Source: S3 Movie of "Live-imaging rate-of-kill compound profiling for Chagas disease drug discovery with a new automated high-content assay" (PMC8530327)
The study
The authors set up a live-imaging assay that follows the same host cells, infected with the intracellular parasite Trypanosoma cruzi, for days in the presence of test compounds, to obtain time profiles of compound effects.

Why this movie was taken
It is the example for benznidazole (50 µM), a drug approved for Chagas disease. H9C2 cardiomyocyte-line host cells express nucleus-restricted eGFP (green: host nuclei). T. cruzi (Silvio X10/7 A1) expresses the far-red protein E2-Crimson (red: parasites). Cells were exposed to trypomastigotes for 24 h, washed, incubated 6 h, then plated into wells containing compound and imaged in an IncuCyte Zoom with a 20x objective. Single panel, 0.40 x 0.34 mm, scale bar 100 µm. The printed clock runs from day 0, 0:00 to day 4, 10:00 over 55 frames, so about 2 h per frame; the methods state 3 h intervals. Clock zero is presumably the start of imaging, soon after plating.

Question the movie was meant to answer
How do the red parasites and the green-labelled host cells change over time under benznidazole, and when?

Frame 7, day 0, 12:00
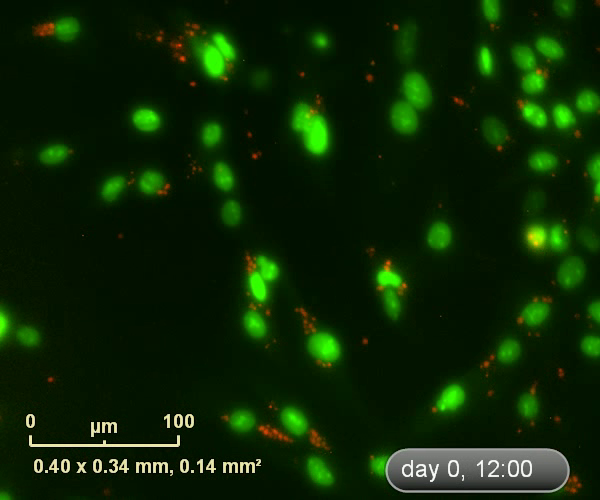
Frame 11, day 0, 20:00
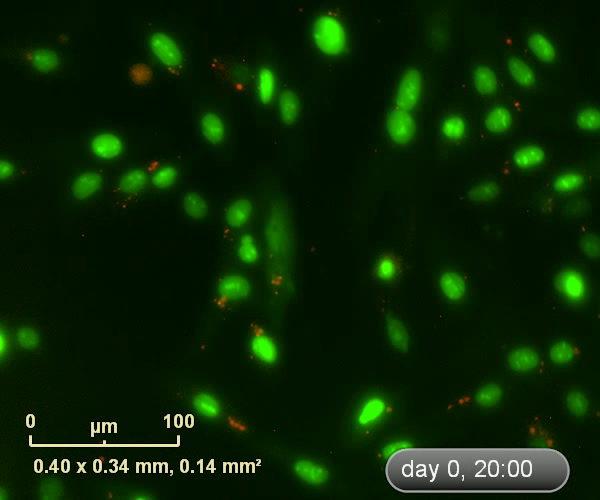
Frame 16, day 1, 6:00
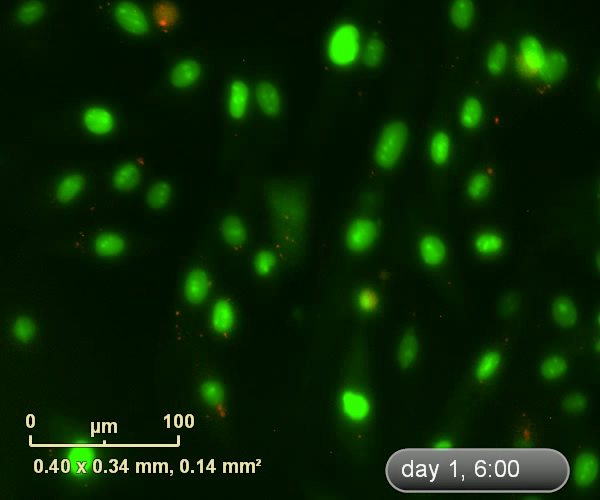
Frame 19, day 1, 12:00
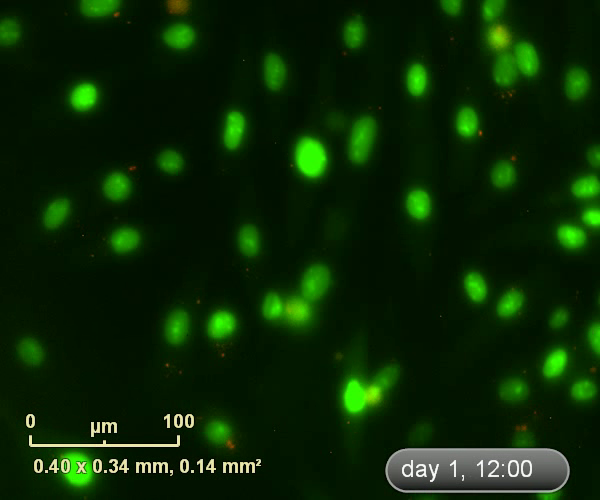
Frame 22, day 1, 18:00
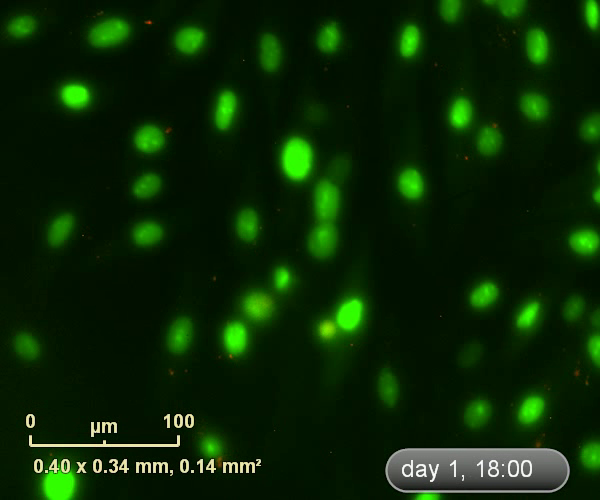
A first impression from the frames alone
One host shows discrete parasites giving way to diffuse reporter before its own nuclear containment fails. Frames: at 12:00-14:00 on day 0 distinct E2-Crimson bodies surround the nucleus; by 18:00 they are replaced by a haze while eGFP is still compact and nuclear; by day 1, 0:00-2:00 the cell is a thin spindle with both reporters mixed; by 6:00 it is a round double-reporter body, which is later lost. The order suggests parasites broke down and spilled their protein inside a still-attached host, and that host injury followed. This would make some host death a consequence of parasite lysis, instead of parasites vanishing because the host died. The order rests on one cell at 2 h sampling, and rounding could blur parasites by defocus.

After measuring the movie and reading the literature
Parasite glow spreads before one host nucleus leaks
In 1 of 3 dying infected cells followed in this film, the parasites' red protein turned from dots into a haze about four to eight hours before the green nuclear label visibly spread, but that nucleus was already shrinking when the haze appeared and another cell spread its green first, so the film does not show that bursting parasites killed the host.

The causal claim needs a membrane-integrity dye, a focus stack and many scored hosts. None can be had from these files, and the count available speaks against a fixed order: of 3 dying infected hosts followed in the benznidazole movie, 1 shows the reported sequence, 1 the reverse and 1 a mixture.

The sequence itself is real in that one cell. Discrete red parasites surround its nucleus until day 0, 14:00. At 16:00 two clusters remain with a trace of haze, and by 18:00 there is only haze. Peak red falls from 169 to 50 while summed red stays near 21-22k and central red more than doubles, as release of a soluble protein would give. Against this, about a third of the red was already lost in the preceding interval. Focus is not the reason: blurring enough to erase the dots halves nuclear edge sharpness, and the real edge stays sharp. Parasites hidden in another plane remain possible.

The green label fails later, but less cleanly than first described. Beside the nucleus it matches red-free controls through 22:00 and is spread along the spindle by day 1, 2:00. Peak green already drops at 22:00, a whole-ring measure showed no rise, and the sector measure can exaggerate it, so the lag is 4-8 h. The cell then appears to become a round two-colour body, gone by frame 23.

Cause stays open. The nucleus shrinks just as the haze forms, its area at a fixed threshold going 261, 233, 166, 143. Nuclear label spread is therefore a late sign and does not date first host injury. Cell B spreads its green by 18:00 while discrete parasites persist for about 14 h, though it may have failed in mitosis. Cell C shows haze, spread green and dots together.

No clear repeat was found in 0 of 3 other movies, none scored exhaustively. The nifurtimox hosts viewed mostly lost dots gradually with intact nuclei. In vehicle, smooth red around intact nuclei occurs in up to 4 of 25 red-ringed nuclei per sampled frame, so that state is not drug-specific.

The source paper already suggests, for nifurtimox, that killing parasites may harm the host; its S4 Fig could not be viewed. Parasite death followed by host necrosis has been filmed in Toxoplasma. What is left is one host's reporter order under benznidazole: a sound single-cell observation with an undecided cause.

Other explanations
(a) Host injury first or a common cause (drug, infection, replating), about 65% as the cause of death. For: shrinkage coincides with haze; cell B has diffuse eGFP by frame 10 (area about 3,800 px, G about 31 above background) while discrete parasites persist to frame 17 (Rmax 154 falling to 92), then appears to round into a yellow body in frame 18; cell C, at the top, has dim spread green, red haze and discrete dots together in frames 12-15 before and within an orange round body. Against: cell B was bright and round in frame 9, so its leak may be nuclear envelope breakdown in an abnormal mitosis; cell C has no clear start.
(b) Defocus or rounding, about 10%. For: haze in frame 10 is a compact disc, smaller than the earlier parasite spread. Against: sharp nuclear edge, no dots in the later spindle. Parasites in another plane cannot be excluded without a stack.
(c) Parasites cleared, leaving old haze, under 10%. For: a third of red lost before frame 9. Against: central haze rises as dots vanish.
(d) Diffuse red as ordinary late infection. For: vehicle has smooth red around intact nuclei in 0 of 10, 2 of 22, 0 of 23, 4 of 25, 3 of 25 red-ringed nuclei at frames 12, 24, 32, 40, 44 (also). Against: those are packed cells; this one had few dots.
(e) Colour bleed: control nuclei have near-zero red at 2-9 px; the target has about 7-32 in frames 10-13.

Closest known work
Nearest opened: PMC8530327 (source, passages) proposes that killing parasites harms the host, for nifurtimox; it gives no reporter order in the passages read. PMC2629126 (opened in passages): live imaging of Toxoplasma in interferon-induced mouse cells, vacuole rupture, then parasite permeability, then host necrosis about an hour later; same general order with cytosolic markers, but a different parasite, an immune trigger and a shorter lag. Left as new: one host's dot-to-haze and nuclear-label order under benznidazole. PMC10681306 and PMC6050952 (not opened, openings only): benznidazole survivors and growth under drug pressure. Checks returned no T. cruzi opening describing this order; the search covers only openly licensed titles and abstracts.

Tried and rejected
Whole-cell defocus rejected by a blur test on nuclear edge sharpness. Display bleed rejected by unmixing and red-free control nuclei. A coarse search for diffuse red objects also picked up dense dots, rounded debris and the scale bar, so it gives no rate; it did find the target cell in the main movie. Nifurtimox objects at lower centre flagged in frames 8-17 proved mostly to be discrete parasites dwindling beside intact nuclei, not a repeat. Posaconazole shows large orange bodies, but crowding prevents ordering. A whole-ring green measure failed to show the leak and is reported as evidence against its size. Control nuclei were not tracked over time, so normal fluctuation in nuclear area is unmeasured. At 2 h sampling the order within frames 9-10 is unresolved.

